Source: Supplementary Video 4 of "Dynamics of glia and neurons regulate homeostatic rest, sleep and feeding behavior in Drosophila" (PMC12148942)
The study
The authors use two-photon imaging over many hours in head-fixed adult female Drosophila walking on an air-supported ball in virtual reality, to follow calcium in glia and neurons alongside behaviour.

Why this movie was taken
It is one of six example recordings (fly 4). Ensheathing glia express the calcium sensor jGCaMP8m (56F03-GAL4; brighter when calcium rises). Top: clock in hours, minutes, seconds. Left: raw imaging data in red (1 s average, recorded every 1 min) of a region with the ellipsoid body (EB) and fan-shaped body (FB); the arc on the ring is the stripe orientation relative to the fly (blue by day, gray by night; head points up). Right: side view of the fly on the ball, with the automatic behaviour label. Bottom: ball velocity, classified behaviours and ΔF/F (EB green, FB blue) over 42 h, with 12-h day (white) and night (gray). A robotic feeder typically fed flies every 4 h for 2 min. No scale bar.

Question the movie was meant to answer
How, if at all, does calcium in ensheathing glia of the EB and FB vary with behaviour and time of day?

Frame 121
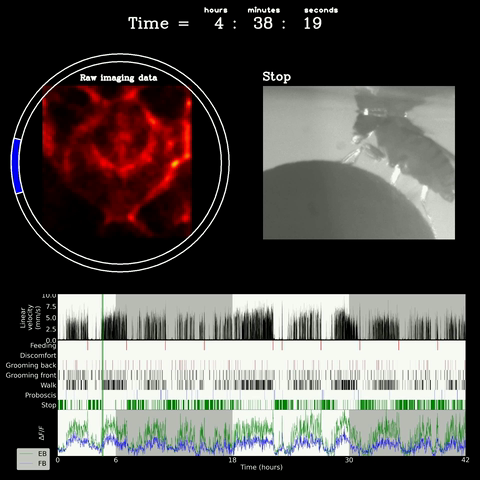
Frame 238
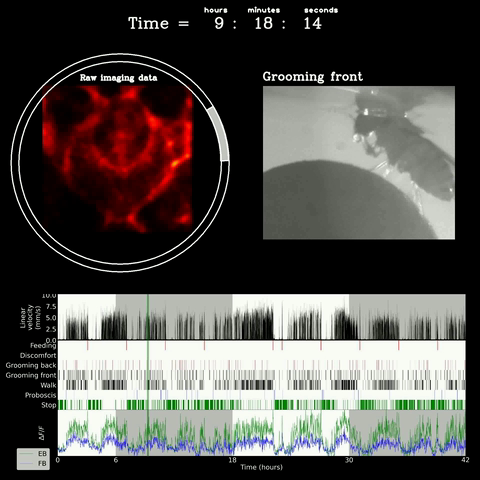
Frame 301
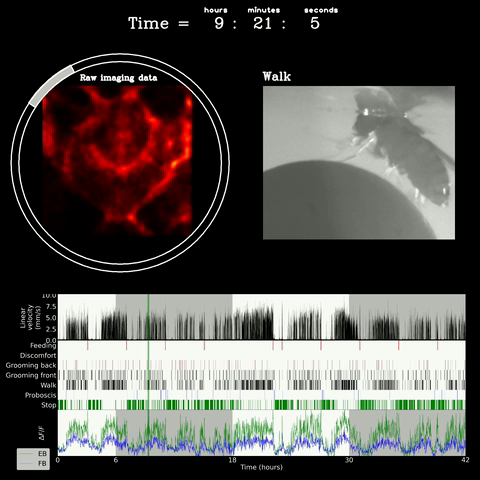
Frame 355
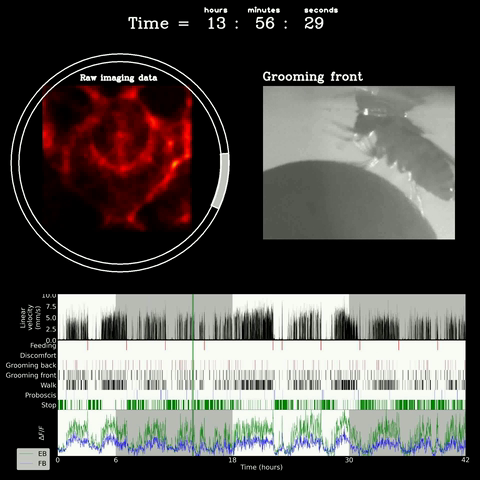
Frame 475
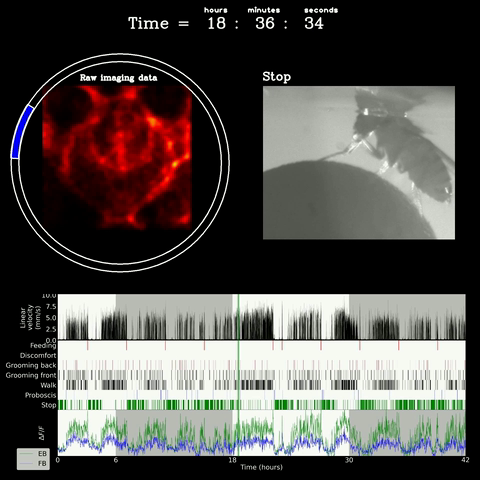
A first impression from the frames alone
Glial calcium cycles keep roughly the 4-h spacing of the feeder, with many rises before a meal and falls around it. Meals are marked near hours 3, 7, 11, 15, 22, 23, 27, 31, 35 and 39. Calcium peaks near hours 2, 5.5-6, 9.5-10, 26, 29.5, 34 and 38 come before the meals at 3, 7, 11, 27, 31, 35 and 39, and many falls lie close to the meal. The glia may therefore be following a hunger-satiety or food-anticipation cycle expressed through walking, and not only a sleep-wake cycle. The match is imperfect: the falls near hours 14 and 38.5 come before meals, and the decline near hour 30 also starts early. Early falls argue against the meal as sole trigger but would still allow a rhythm with the feeding period. Hunger is known to increase walking in flies; entrainment of glial calcium here is a guess.

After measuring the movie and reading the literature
Glial cycle follows actual meals, not a clock
In six flies offered food about every four hours, calcium in brain glia usually fell after a meal as the fly stopped walking, and in the two flies that missed meals the clear four-hour cycle was lost, which argues against a learned meal-time rhythm but does not settle it.

The first reader saw glial calcium keep the spacing of the feeder, rising before a meal and falling around it. That is real. In digitised traces from six flies, fan-shaped-body calcium fell across 59 of 62 meals, by 1.48 SD on average; the largest of 1,000 shuffles gave 0.95. Four of six flies are individually convincing; flies 3 and 6 are not. In fly 4 the count is 9 of 10, but at 4 of 10 meals the steepest fall came before the meal, so the meal is not the only trigger. Walking falls at 57 of 62 meals, so the cycle is one of behaviour as well as of glia.

Is it a learned meal-time rhythm? The test needed is a missing meal, and two movies contain one: fly 4 waits 7.1 h, fly 2 waits 16 h. First the result against my reading: one of the four empty slots, hour 24 in fly 2, has a calcium fall of 0.82 SD, the largest of that gap. The other three have none, and averaged over fly 2's three slots the fall is ordinary for the gap (18% of phases as large). The four-hour component drops from 1.43-1.63 SD to 0.13-0.16 SD and returns on refeeding. This argues against an entrained rhythm, in two flies, with near-continuous walking a possible mask.

Is it hunger acting through walking? Hunger was not measured here. A simple integrator of walking and stopping explains 63-75% of the variance in five flies and 33% in the sixth; time since meal helps slightly in one of six. But trained outside the gap, it predicts fly 2's calcium to keep climbing during deprivation, and instead calcium sagged, -0.18 SD against 1.07 predicted. Walking is therefore not the whole account in that fly. The sag is also visible in Supplementary Fig. S3d. Drift, bleaching, daily modulation or adaptation could cause it; I cannot tell which. Fly 4's gap is predicted well.

The movie's trace looks detrended, and its raw excerpts are too sparse to check it.

The paper already reports the substance: walking before and rest after meals (Figs. 1i, 2d), rest rather than food lowering calcium in 11 ball-block trials, shorter feeding intervals, and deprivations of 7.1 and 16.0 h matching these gaps. It assigns hunger to dFB neurons. Post-meal sleep and starvation hyperactivity were known. What remains new is a small omitted-meal check and one fly's unexplained sag.

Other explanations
(a) Learned anticipation or entrained ~4-h rhythm: about 5%. For: calcium and walking are high before most meals; one of four omitted slots has a fall (fly 2, h 24). Against: the other three slots do not; no 4-h component in fly 2's gap. Only two flies, and near-continuous walking could mask a rhythm.
(b) Direct hunger/satiety signal in EG beyond walking: about 5%. For: time since meal helps slightly in 1 of 6 flies (fly 5, R2 0.66 to 0.71, p=0.04, uncorrected, expected by chance about once in four such sets). Against: 5 of 6 show no gain; FB sags in fly 2's gap, opposite to a growing hunger signal; ball-block trials.
(c) Extra process on top of walking, such as slow adaptation, daily modulation, bleaching or the trace's detrending: about 50% that one of these causes fly 2's sag; it does not replace the main explanation. S3d, which appears to be the same fly, also shows FB declining in the gap, so the movie's detrending alone is less likely.
(d) Independent ~4-h sleep-wake cycle, meals coincidental: under 2%; locking exceeds all 1,000 shuffles.
(e) Artefact of filtering, z-shift or feeder motion for the slow cycle: about 5%. Walking, measured separately, shows it. Meal-time spikes may be startle or brief walking (authors).

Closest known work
Nearest: PMC12148942 (source, opened). Same flies, same meal-walk-rest cycle, stronger tests (ball block, frequent feeding, food deprivation). Left as new: only the omitted-slot check and the mismatch between walking and calcium in one fly's gap.
PMC5119887 (Murphy 2016, opened by keyword): flies sleep more for about 20-40 min after a meal, and it cites that starved flies sleep less or move more. Behaviour without glial imaging.
PMC5042652 (2016, opened by keyword): starvation causes sustained locomotion through AKHR octopaminergic neurons; no glia, no meal schedule.
PMC6993826 and PMC4585804 (abstracts only, not opened): food entrainment of circadian rhythms and mouse clocks; not 4-h schedules. Three searches found no fly study of 4-h anticipation.

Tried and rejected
First meal-detection threshold missed pale marks; lowered to recover all slots. EB digitisation is poor in fly 1 (52% of columns valid), so FB was used. A general extra calcium fall at lights-off was not repeated across flies. Raw-panel check failed. Fitted time constants vary widely between flies (3-36 min walk, 7-38 min stop), so they are not interpreted. My earlier statement that nothing recurs at the omitted slots was too strong: 1 of 4 shows a fall. Circular shifts test phase-locking only.

